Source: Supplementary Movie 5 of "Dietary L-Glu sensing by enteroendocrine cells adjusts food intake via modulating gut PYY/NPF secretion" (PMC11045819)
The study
The authors manipulate enteroendocrine cells (EECs), hormone-secreting cells scattered in the midgut lining of adult mated female flies, and ask how diet, calcium activity in these cells, peptide secretion and food intake are related.

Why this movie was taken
It is one of a set in which a known calcium regulator is knocked down in EECs; a companion movie shows the control without knockdown. Here stim is knocked down by RNAi. Stim is an ER membrane protein that senses falling ER calcium and opens the plasma membrane channel Orai to let calcium in. The driver tap1.3-B-Gal4 expresses both the RNAi and the calcium sensor GCaMP6f (green, brighter when cytosolic calcium rises) in a subset of midgut EECs. Flies 3-5 days after eclosion were raised on cornmeal food; the gut was dissected, embedded in gelatin-based imaging gel and filmed at 25 °C. Single panel, single confocal plane, one image per second for about 10 min (clock at lower left). Field about 319 µm wide; scale bar 20 µm.

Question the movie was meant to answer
How does cytosolic calcium behave over time in individual EECs when stim is knocked down?

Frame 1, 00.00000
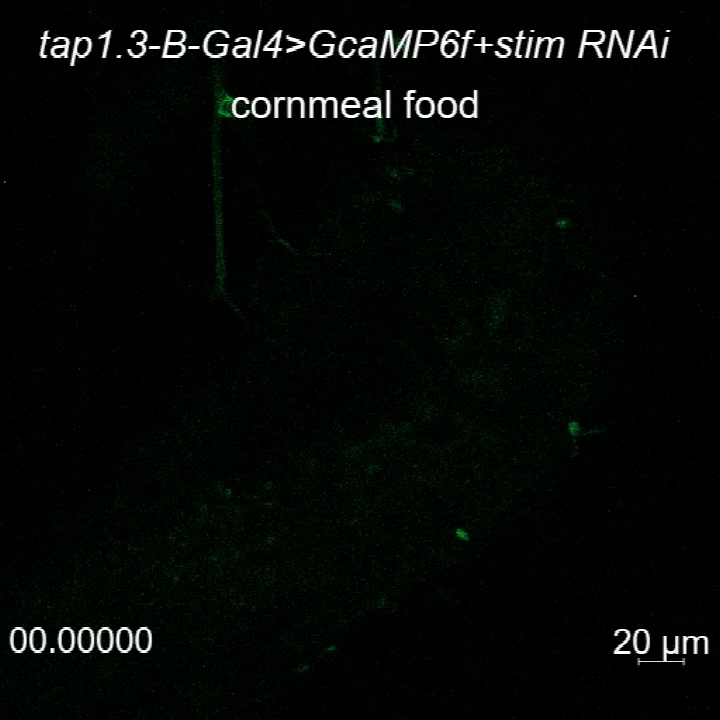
This is a living midgut, a tube of absorptive enterocytes with single enteroendocrine cells (EECs) scattered among them. EECs sense nutrients and other gut cues and store peptide hormones in vesicles, and a rise in cytosolic calcium triggers their release. In many secretory cells, calcium first leaves the ER through IP3 receptors. Stim then senses the depleted store and opens Orai, so entry from outside refills the ER and can sustain repeated calcium rises. Knocking down stim should weaken that refill step, so the movie asks whether individual EECs can still generate calcium transients, and how often, large or long these are.

At the start, most of the labelled population appears quiet. A few compact cells, mostly toward the outer margin of the curving gut, carry moderate GCaMP6f signal, while the rest of the wall holds only faint, cell-sized spots, as in the close-up. That fits low resting calcium, but one frame cannot separate it from weak sensor expression or cells lying outside the single confocal plane. The brighter cells could be active or simply express more sensor. The long, straight, branching strand beside the gut is probably an autofluorescent trachea supplying oxygen rather than an EEC. Only changes over time will reveal activity.

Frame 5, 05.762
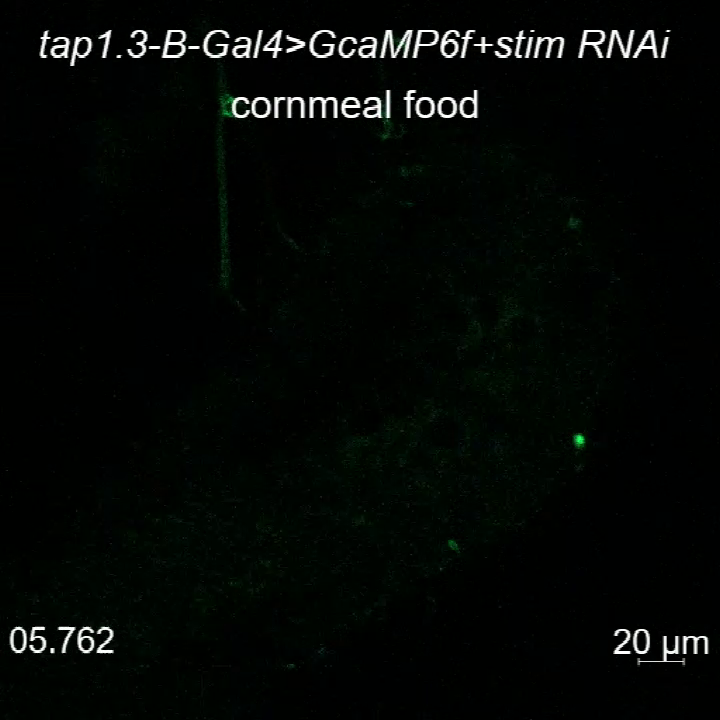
One EEC at the outer margin of the gut has probably raised its cytosolic calcium: within about six seconds its GCaMP6f signal goes from moderate to by far the brightest in the field. The two other marginal EECs do not brighten and even look slightly dimmer, so the rise belongs to this cell and is not a wave shared across the epithelium. The gut wall has shifted slightly and unevenly, probably through visceral muscle contraction or settling in the gel. The cell could therefore have moved further into the focal plane, though so strong a gain favours a real rise.

A single rise is compatible with stim knockdown. Calcium could come from ER stores that still hold some, or through other plasma membrane channels, and RNAi may leave some Stim. How long it lasts and whether it repeats will say more about refilling. Elsewhere the faint spots have blurred into background, which motion or focus could explain, so I read no calcium fall there.

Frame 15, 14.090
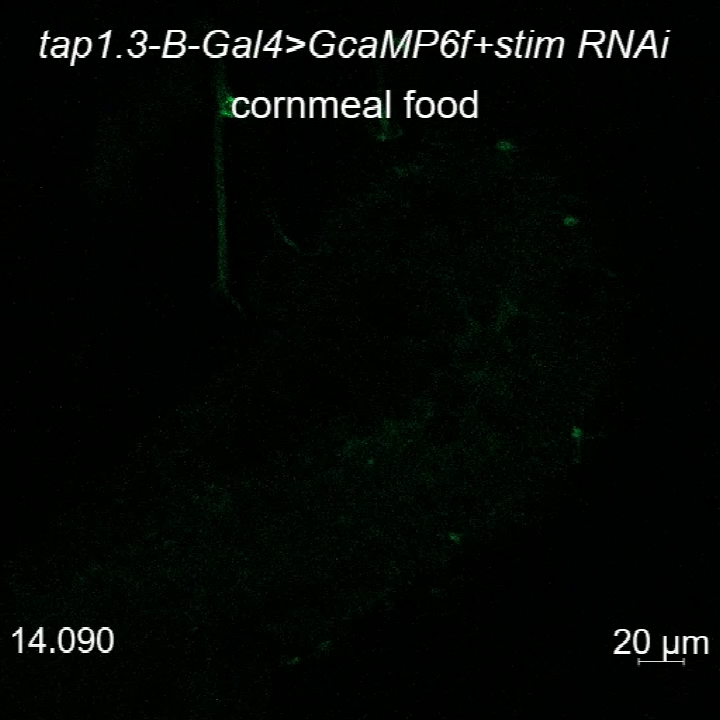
The active EEC has already cleared most of its calcium: its GCaMP6f signal falls from by far the brightest to moderate by clock 09.881 and stays there at 14.090. The whole rise and fall therefore took less than about 10 s. GCaMP6f unbinds calcium within about a second, so the drop should largely follow the cell's own calcium, probably pumped back into the ER by SERCA and out across the plasma membrane. The cell has moved only a few micrometres, although some loss of focus could add to the dimming.

A short rise without a plateau would fit poor Stim-Orai entry, but normal EECs may also make brief transients, so the control must decide.

Farther along the same margin, another EEC becomes visible by 09.881 and is clearer at 14.090, while its neighbour brightens slightly. Both changes are small, and the wall is still shifting, so these cells may be coming into focus rather than raising their calcium.

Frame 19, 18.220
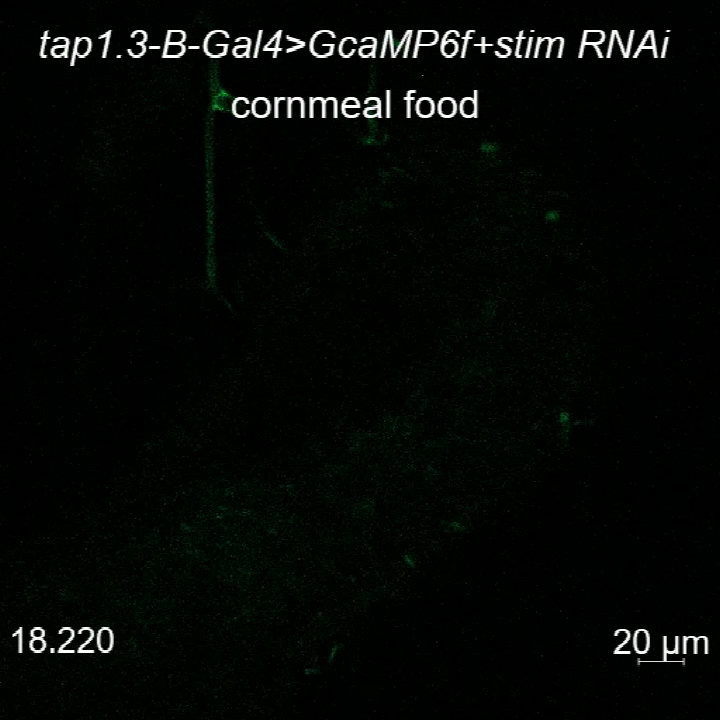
The gut wall moves while its EECs stay quiet: no cell repeats the strong calcium rise seen at 5.762, and the marginal EECs are as dim as before or slightly dimmer. The EEC that fired has therefore not fired again in any image so far, though about 12 s is too short to say that its ER failed to refill.

The upper bend and the neighbouring trachea shift several micrometres one way, while EECs along the lower margin shift partly the other way. That uneven deformation fits visceral muscle contracting around the tube better than simple stage drift, although relaxation in the gel remains possible.

A slender labelled spot appears at the lower margin and the patchy signal in the upper wall fades. Both probably reflect tissue crossing the focal plane, since the spot is weak and arrives with the movement, so I count neither as a calcium change.

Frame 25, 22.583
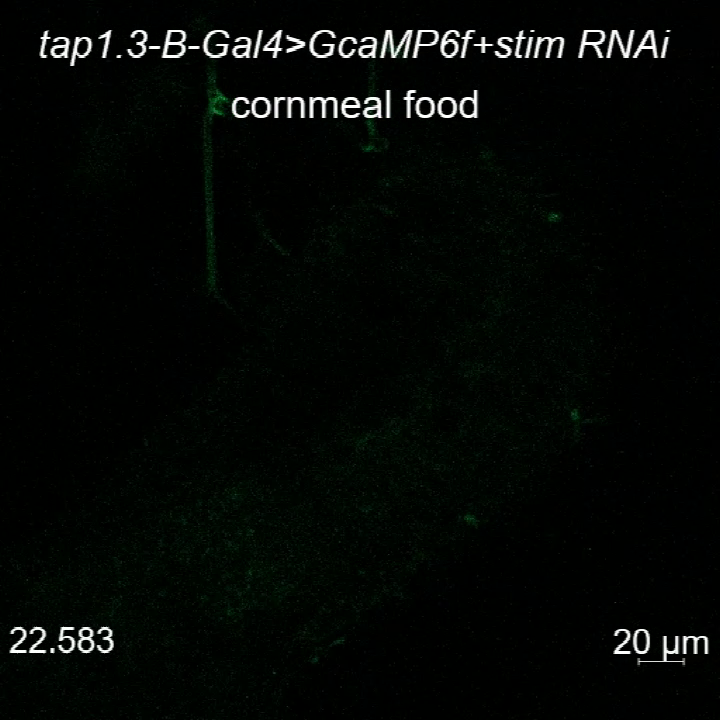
No EEC fires a calcium transient in this interval, while the gut wall keeps deforming. The EECs along the lower and outer margin move about 4 to 6 µm along the bend, the nearby tracheal end shifts about 3 µm in another direction, and the EEC next along the upper margin barely moves. Such uneven displacement again suggests visceral muscle pulling on the tube, or the gut relaxing in the gel.

The EEC at the top of the bend nearly disappears, and the slender spot at the lower margin is lost. Falling calcium could dim a cell, but these were already weak and the tissue is moving, so they have more likely left the single confocal plane. The faint patches in the lower wall also rearrange without any one cell standing out, which I do not read as activity.

The strong early transient therefore remains the only clear one in the frames so far. This quiet is compatible with weakened store refilling, but equally with ordinary rests between transients.

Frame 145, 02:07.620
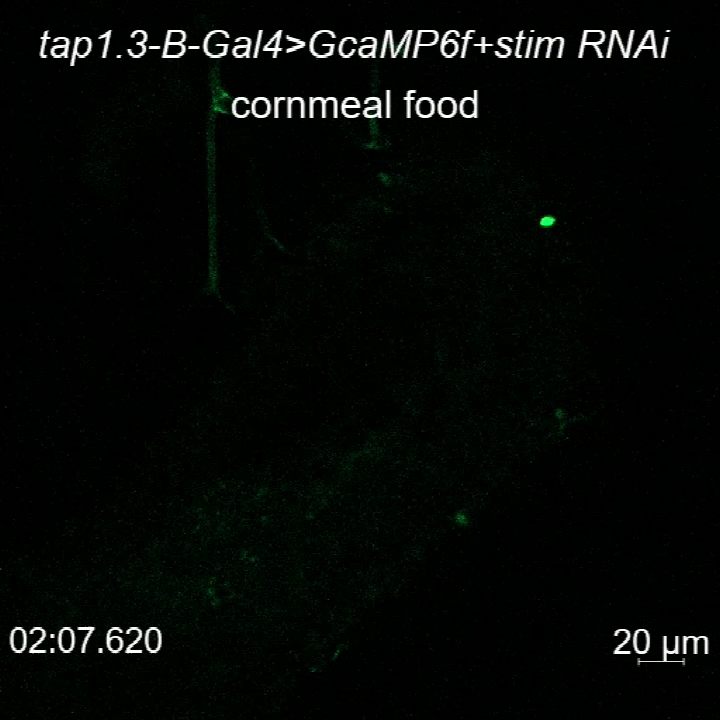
Two EECs on the outer margin now fire repeatedly, each at its own pace, so stim knockdown has not abolished strong calcium signalling. The EEC midway around the bend, which fired first, brightens again at 26.813, dips at 30.985 at almost the same position, and is very bright at 35.080 and 39.487, so it can regain a strong rise within about 8 s. It is mostly dim until a further rise at 01:50.327 and 01:54.783. The EEC near the top of the bend, weak at 22.583, turns on abruptly at 47.928 and stays bright until about 01:15, then fires again from 01:59.061 and is still intense at 02:07.620. Its first rise therefore lasts nearly 30 s and its onsets are about 70 s apart, which weakens my suggestion that brevity reflects poor Stim-Orai entry. The lower marginal EEC brightens once, near 01:28.

The bend also swings to one side and back, most clearly near 01:01, 01:24 and 01:46, which favours rhythmic visceral muscle contraction over settling in the gel. The midway EEC dims as the wall swings, so some of its dips are probably focus; the top EEC stays bright through the swing at 01:01.

The two cells lie about 90 µm apart and mostly rise at different times, so their triggers are probably separate. Residual Stim, remaining ER stores or other calcium channels could supply the rises; only the control can show whether activity is changed.

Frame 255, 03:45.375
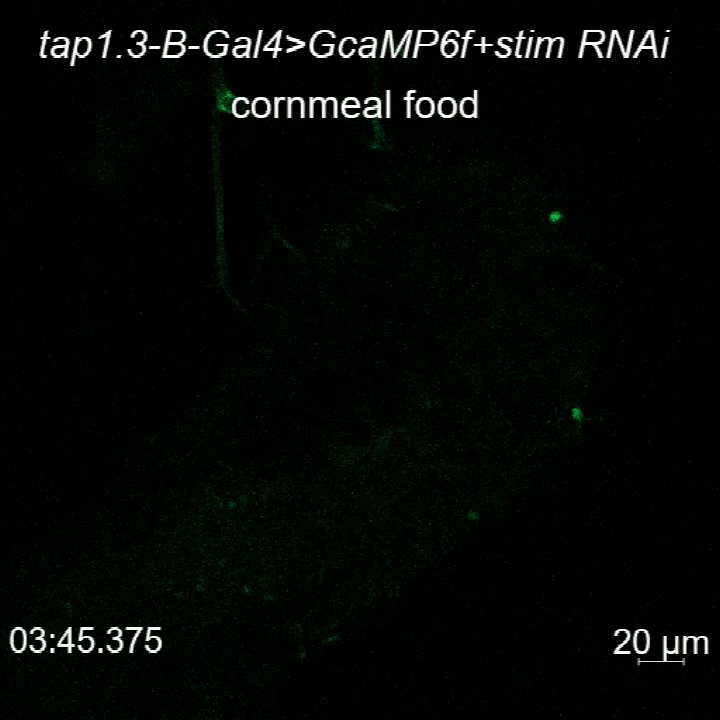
The EEC midway around the bend keeps firing, so its releasable calcium recovers within tens of seconds despite stim knockdown. Its GCaMP6f signal is strong at 02:17.355 to 02:21.593, 02:31.159, 02:39.730, 03:00.826 and 03:14.615, and again from 03:24.201 to 03:32.571. Some of the dips between come as the wall swings and are partly focus, as probably is its near loss at 03:41.166, but at nearly the same wall position the cell is much dimmer at 02:48.086 than at 03:24.201, so real falls in calcium occur too.

The top EEC works more slowly. The rise that began at 01:59 holds until 02:21.593, fades at 02:26.904 and is over by 02:40. After a quiet spell of more than half a minute the cell jumps from dim at 03:14.615 to intense at 03:18.817 and is still bright at 03:41.166. Onset within one image and a plateau of more than 20 s fit a regenerative calcium release followed by a sustained phase.

The lower marginal EEC also fires, brightly at 02:17.355 and very brightly at 03:14.615, and is dim in the next image each time. All three marginal cells are therefore bright at 02:17, but they rise and decline at different times, so overlap may be chance. Residual Stim, or refilling through other channels, could support this activity.

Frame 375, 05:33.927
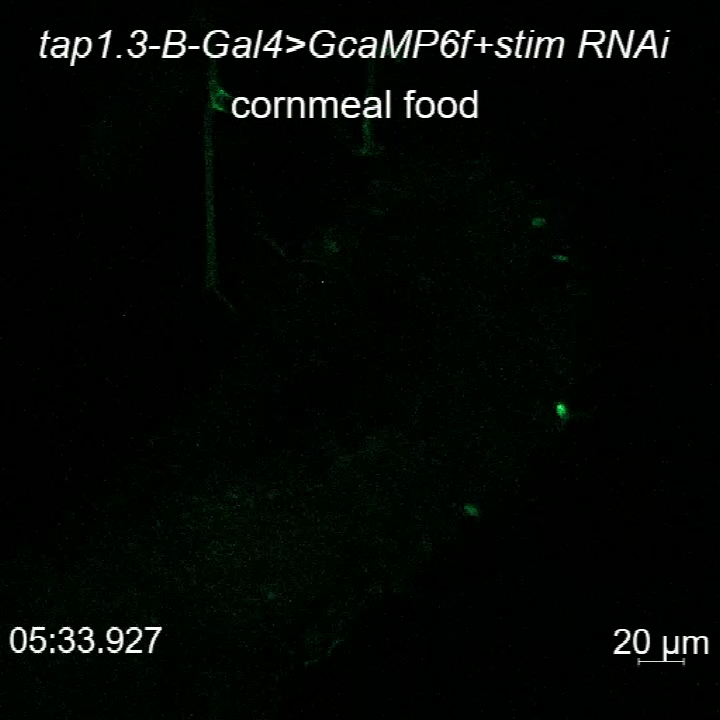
At least four EECs fire strongly in this interval, so stim knockdown still leaves cells able to release calcium repeatedly after five minutes. The midway EEC rises near 03:50, at 04:07.969 to 04:12.174 and again by 04:21.859. An EEC in the upper wall near the tracheal end, until now a faint spot, flashes at 04:07.969 and has nearly faded by 04:17.453, showing that some weak wall spots are quiet EECs. The lower marginal EEC brightens briefly at 04:31.400 and 04:40.322.

The top EEC ends its long rise by about 04:04, about 45 s after it began, rests, and turns on again at 04:49.686. It is at the top of the display range from 05:03 to 05:17 and weak by 05:29.735. Rises of tens of seconds separated by similar rests now look like this cell's habit.

The midway EEC does the reverse: it is almost dark from 04:49.686 to 05:12.935, then bright at 05:17.078 with little wall movement, so that rise is probably real. After 05:25.546 it brightens while the top EEC fades and neither moves much, which argues for separate calcium changes rather than shared focus. The lower marginal EEC also brightens at 05:17, so a common trigger for those two is possible. The small spot beside the top EEC at 05:33.927 appears as the wall is displaced and is probably another labelled cell entering the plane.

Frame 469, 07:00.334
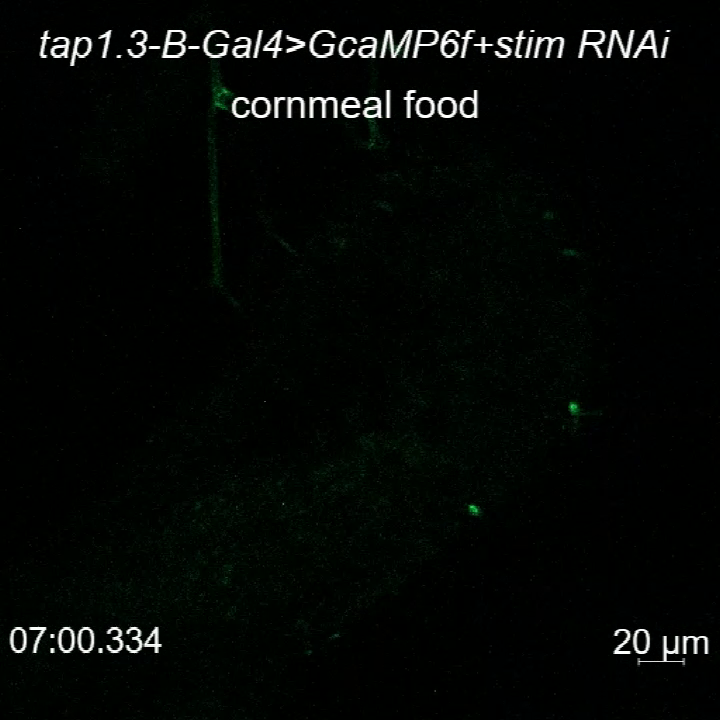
The top and midway EECs take turns in this interval, and neither cell's releasable calcium has run out nearly seven minutes in. The top EEC fires first: dim at 05:46.835, it is intense at 05:51.263 and still bright at 05:59.783, then fades and stays quiet from about 06:10 onward. The midway EEC, still moderately raised at 05:38.280, is mostly dim while the top cell is on. It recovers to a strong rise at 06:33.634, falls to moderate at 06:37.971, and is strong again at 06:42.168 and 06:46.536 before dimming at 06:50.741. The wall shifts enough that the dip at 06:37.971 may be partly focus, so this is either two transients or one long event.

Its near-disappearance at 06:56.089 is less trustworthy as a calcium fall. Fine parallel strands, probably visceral muscle fibres, appear in the lower wall as the bend swings, so the gut has moved through the focal plane, and the cell partly returns by 07:00.334.

The lower marginal EEC is bright at 05:38.280, faint through 06:50.741, then brighter at 06:56.089 and more so at 07:00.334. It outshines its 05:33 signal at almost the same position, so a calcium rise is likely, although its depth may differ. A slender second cell on the lower margin also brightens once, at 05:55.662, during a wall swing, so it may simply have entered the plane.

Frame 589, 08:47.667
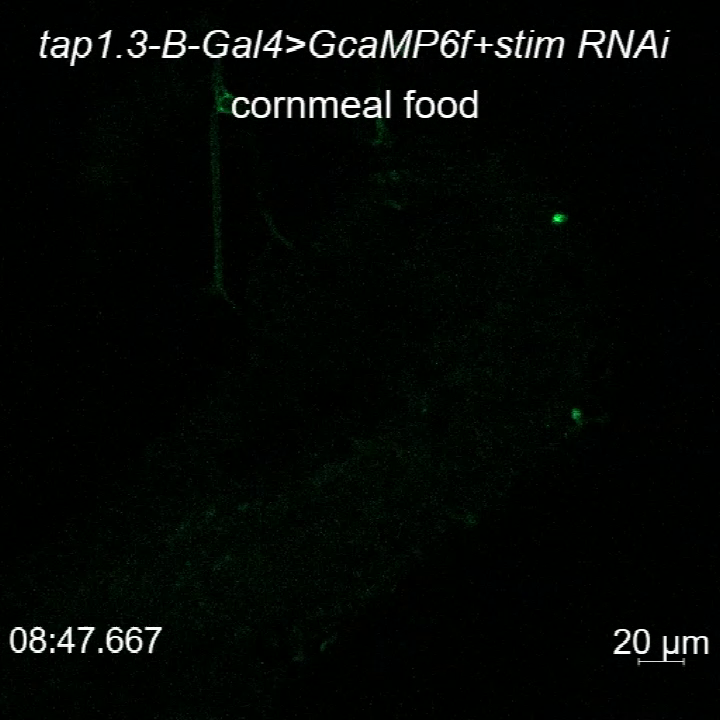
The midway EEC fires at least four times in this interval and the top EEC twice, so strong calcium rises continue almost nine minutes in despite stim knockdown. The top EEC jumps from dim at 07:13.001 to intense at 07:17.308 and fades by 07:32.277; the midway EEC follows, peaking at 07:28.003 as the top cell declines. The midway cell fires alone at 07:49.428 and again from 08:15.546 to 08:24.331, so that rise holds for at least 9 s while the top EEC stays quiet. The whole margin darkens at 07:40.892 to 07:45.110 and around 08:03, when the bend has swung aside, and I read that as focus.

The midway cell's signal is low at 08:38.001 and very high again at 08:42.389 with the wall near its resting position, so calcium probably fell and rose within about 20 s. Refilling through residual Stim, SERCA recapture or other entry routes must be quick enough for that. Its weak signal at 08:28.556 is less informative because the wall has shifted through focus.

The top EEC also goes from faint to intense between 08:38.001 and 08:42.389, and both cells are declining by 08:47.667. A shared trigger could explain this, but with two cells that fire so often, chance is just as likely. The lower marginal EEC brightens modestly at 08:11 to 08:20 and again from 08:38, so the margin does not fire as a unit.

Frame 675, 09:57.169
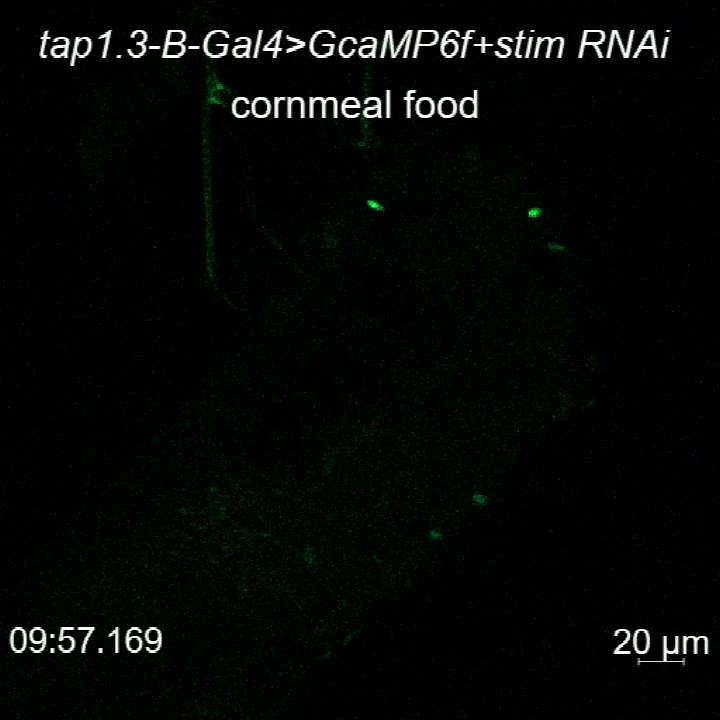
The labelled EECs are still producing strong calcium rises at about ten minutes. The top EEC declines only partly after 08:42, is lost for a moment with the wall swing at 09:04.844, and from 09:26.071 to 09:47.641 holds another intense rise of at least 20 s. Beneath it the midway EEC makes shorter, more modest rises, clearest at 09:21.802 and 09:30.434, and the lower marginal EEC flashes once at 09:17.608.

In the upper wall near the tracheal end, a faint spot at 09:52.928 becomes one of the brightest cells by 09:57.169. It moves only a few micrometres, so a calcium transient is the likeliest cause. It lies where a wall cell flashed at 04:08, keeping the same distance from the top EEC, so this is probably the same cell firing again after more than five minutes. EECs in one piece of gut thus differ widely in pace.

The top EEC dips at 09:52.928 and rebounds by 09:57.169. That dip, and the midway EEC's disappearance, coincide with a shift of the bend by about 12 µm, so neither is a secure calcium fall. The slender spot beside the top EEC probably entered the plane.

Stim knockdown therefore leaves repeated transients possible throughout, perhaps through residual Stim or other entry routes; whether their rate is changed needs the control.

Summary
EECs turn nutrient and other gut cues into hormone release, with cytosolic calcium triggering vesicle secretion. In many cells Stim and Orai refill the ER after calcium release. Here, despite stim knockdown, EECs make strong GCaMP6f rises from the first seconds to the last image, each cell at its own pace. The midway EEC is the busiest: it fires at 5.762, 26.813 and 35.080, then about 15 times in ten minutes, mostly for a few to some 15 s. The top EEC makes about eight longer rises, typically 30–40 s, starting near 00:48, 01:59, 03:19, 04:50, 05:51, 07:17, 08:42 and 09:26, with rests between most of them. The lower marginal EEC gives brief flashes (strongest at 03:14, 04:31 and 04:40), and an upper-wall EEC fires only at 04:08 and 09:57. Top and midway cells are bright together no more often than chance predicts. Throughout, the bend swings by about 10 µm roughly every 22 s, probably through visceral muscle contraction. This carries the midway cell partly out of the focal plane and makes some of its dips uncertain, but hardly affects the top cell.

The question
The movie answers it for single cells: with stim knocked down, individual EECs still produce large, repeated, independent calcium transients, with no clear run-down by ten minutes. The clearest evidence is the top cell's sharp onsets and long plateaus, the midway cell at 26–39 s, and the opposite changes of the two after 05:25. Successive images are about 4 s apart, so briefer events are missed, and the brightest peaks reach the display limit, so amplitudes cannot be compared. In the matched control gut, counted the same way, four clear cells made roughly 10, 7–11, 4 and 3 rises, so activity here is certainly not abolished and the midway cell is faster than any of them. One gut each cannot settle a rate; the authors' caption states that stim knockdown raises oscillation frequency. EECs of normal midguts also oscillate singly (PMC9450890). Secretion and feeding were not observed.

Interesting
First, the authors' reported increase is the opposite of what simple loss of refilling predicts. Elsewhere, STIM1 suppresses L-type calcium channels and, with its partner POST, inhibits the plasma membrane pump PMCA (PMC7786003), and zebrafish lacking stim2a have more frequent but smaller neuronal calcium oscillations (PMC7503814). Loss of stim could therefore free voltage-gated entry or speed clearance, letting each cycle restart sooner. Nothing here measures this and my confidence is low. An ER calcium sensor, removal of external calcium, and channel or PMCA knockdown combined with stim RNAi would test it.

Second, some onsets of the top cell coincide with wall swings, which raises the idea of stretch activation. But about 25 swings brought only about eight rises, several of which began with the wall at rest, so stretch is at most a modulator. In flies, Piezo in gut-innervating neurons senses gut distension (PMC7920550); whether mature EECs sense it is not shown here. A muscle relaxant and controlled stretch would test it.

Third, a fine process seems to extend outward from the midway EEC. Its brightness stays the same while the cell's own signal changes about fivefold, so it does not carry the calcium rise. That favours an autofluorescent tracheole over an extension of the cell, with moderate confidence. A membrane label with a tracheal marker would identify it.

